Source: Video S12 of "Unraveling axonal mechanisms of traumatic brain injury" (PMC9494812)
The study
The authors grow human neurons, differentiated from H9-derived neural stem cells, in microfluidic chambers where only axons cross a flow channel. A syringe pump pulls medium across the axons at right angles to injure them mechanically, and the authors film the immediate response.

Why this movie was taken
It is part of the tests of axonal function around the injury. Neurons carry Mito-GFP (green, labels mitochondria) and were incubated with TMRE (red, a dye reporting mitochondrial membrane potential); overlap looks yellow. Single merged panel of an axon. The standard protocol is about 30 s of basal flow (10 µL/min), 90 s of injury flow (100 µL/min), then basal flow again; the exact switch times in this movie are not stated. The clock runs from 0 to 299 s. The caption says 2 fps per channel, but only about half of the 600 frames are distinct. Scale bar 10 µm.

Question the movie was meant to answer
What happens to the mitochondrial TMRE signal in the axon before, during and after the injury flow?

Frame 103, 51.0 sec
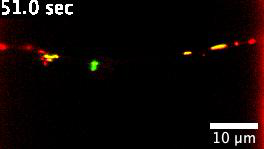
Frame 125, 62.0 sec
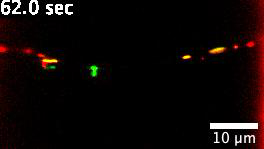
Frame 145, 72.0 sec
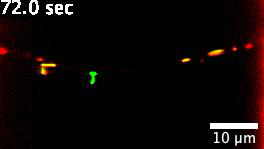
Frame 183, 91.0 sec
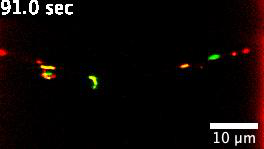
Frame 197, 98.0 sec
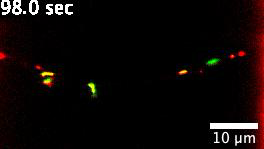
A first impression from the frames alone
One axonal mitochondrion loses its potential, stays discharged for about half a minute, then recharges while the axon is still being bent. Seen: TMRE leaves the hooked organelle at 45-51 s (close to absent at 51-76.5 s), while its Mito-GFP stays bright and the other clear Mito-GFP mitochondria keep dye. TMRE is returning at 85 s and strong by 91-98 s, before the axon reaches its largest bow. It stays TMRE-filled in sharp frames for the rest of the movie. Established: a reversible loss with the matrix marker retained fits transient permeability-pore opening, calcium loading or a flash-like event, but a discharge of about 33 s is long for a brief flicker. Inference: the trigger is local and self-limiting and does not scale with deformation, because recovery comes before the fastest yield and no second loss is seen. A refractory or protected state after one episode is a further guess.

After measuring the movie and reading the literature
One axon mitochondrion discharges, then recharges during bending
In a single filmed human axon being bent by flow, one mitochondrion loses its voltage-sensing dye for about 33 seconds and refills before the axon is bent furthest, and at least one of its three tracked neighbours does the same later; this resembles known mitochondrial flickering, and whether the flow causes it was not tested.

What could not be tested comes first. There is no TMRE movie without flow, no raw channel, no stated switch time and no inhibitor, so nothing here links the event to the flow or names its mechanism.

TMRE collects inside mitochondria only while they hold a voltage. In this one axon, a hook-shaped mitochondrion empties of TMRE and refills while its matrix GFP stays bright. Its TMRE/GFP ratio is about 1 until 45 s, halves by 51 s, falls to about 0.14 by 78-84 s, returns abruptly from 84 s and reaches about 0.8 by 90 s. The left bar keeps its dye and sharpness throughout, which argues against bleaching or a focus change. The recovery comes well before the greatest bow at about 121 s.

It is not the only case. Of four Mito-GFP organelles tracked, two lose and later hold TMRE again: the hook, and the large right-hand one, which empties at 80-90 s, is still empty at 152-155 s and is filled when back in focus at 215 s. The small right-hand one probably does so, on two usable low frames; the left bar does not.

Two further signs are weaker than they looked. Red beside the hook, perhaps released dye, is highest in the whole movie at 48-56 s, but smaller rises occur without a loss, it begins very early, and compressed green varies with it. The hook shortens at its loss, but the left bar shortens without one and the hook shortens again while charged; bending or tilt can do this. Saturation means return of dye is shown, not return to the original voltage.

The paper calls membrane potential unchanged. Fig. 7I shows this very axon at 20.5, 113 and 232 s, all outside the hook's empty period, with the right-hand organelles cropped away; its mean curve falls alike in control and injured axons. The average is not contradicted, but it hides these events. Supplements S1, S2 and S4 have no TMRE.

The nearest opened result is spontaneous fluctuation of single mitochondria in neurons at similar dye doses. Light on such dye provokes reversible flicker in muscle cells, and axonal mitochondria show clustered transient redox events that nerve crush increases. I read this as a known kind of transient depolarisation, more likely light-promoted or spontaneous than flow-triggered. What remains new is only the setting: one axon, during bending. Event counts in the authors' own no-flow TMRE recordings would settle whether flow matters.

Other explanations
1. Focus or chromatic shift (about 5% for the hook). FOR: its edge sharpness falls 0.46 -> 0.37 and its lower arm blurs at 78-84 s; right-hand organelles go in and out of focus after 100 s. AGAINST: GFP stays bright and the left bar stays sharp in both colours; when the hook does defocus (215-220, 285-291 s) GFP falls too. For the small right organelle this rival is stronger (about 30%).
2. Bleaching (<2%): signal returns.
3. Channel misregistration (about 1%): seen as red/green splitting in fast frames (102.5, 117 s), not as 33 s of absence.
4. Display saturation and compression: do not create the event but make its true depth and the completeness of recovery unknown.
5. Flow-triggered calcium loading (about 25% as contributor). FOR: the paper shows axonal Ca2+ rising during injury (Fig. 3). AGAINST: mean FURA-2 rises mainly late in or after the injury window, while this loss starts at 46 s and reverses at 84 s. Different axons; mitochondrial Ca2+ was not measured.
6. Replacement by another mitochondrion (<3%): the GFP object is continuous, with no arrival.

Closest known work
NEAREST: PMC3587568 (opened passages): single mitochondria in cultured hippocampal neurons fluctuate spontaneously at 50-500 nM TMRM. Same: neurons, sister dye, similar dose, individual organelles. Differs: no bending, no matrix marker.
PMC4244163 (opened passages): illuminating TMRM causes reversible, cyclosporin-sensitive flicker, typically within 20 s, with dye efflux and re-uptake. Differs: myotubes.
PMC4802380 (opened passages): axonal mitochondria show redox/pH events with shortening and re-elongation, clustered but not strictly time-locked, more after nerve crush. Differs: not TMRE, no flow.
PMC5472732 (opened passages): transient depolarisation with inner-compartment constriction in neurons, Ca2+ and K+ dependent. Differs: no injury.
PMC8612704 (opened passages): TMRM lost hours after axotomy, SARM1-dependent. Differs: slow, degenerative.
PMC8998891 (opened passages; about 10 s timing from its abstract): scratch lowers potential in nearby cells. Differs: Rh123 in cultured neuroglial cells, not single axonal organelles.
PMC8278022 (abstract only): spontaneous transient depolarisation occurs from plants to mammals.
LEFT AS NEW: only that such events are seen in an axon while it is being bent by flow, with one recovery before maximum bow (n = 1 organelle).

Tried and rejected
Dye-release control: the peak fits the loss and is the movie's highest near the hook, but smaller peaks elsewhere and green covariation weaken it; downgraded from strongest evidence to supportive.
Shortening as part of the event: rejected as specific, since the left bar shortens without discharge and the hook shortens again while charged.
Large right organelle empty until 187 s: withdrawn; secure only to about 155 s.
Upper and lower halves of the hook: lower half fades first and refills later at several frames (0.42 against 0.67 at 50.5 s; 0.38 against 0.65 at 86 s), but not at 52-54 s consistently; no travelling front claimed.
Dye plume beside the large right organelle: unreadable because of bright neighbours and the red edge.
Repeated frames: no identical pairs in the frames listed, but compression noise prevents counting truly distinct ones.

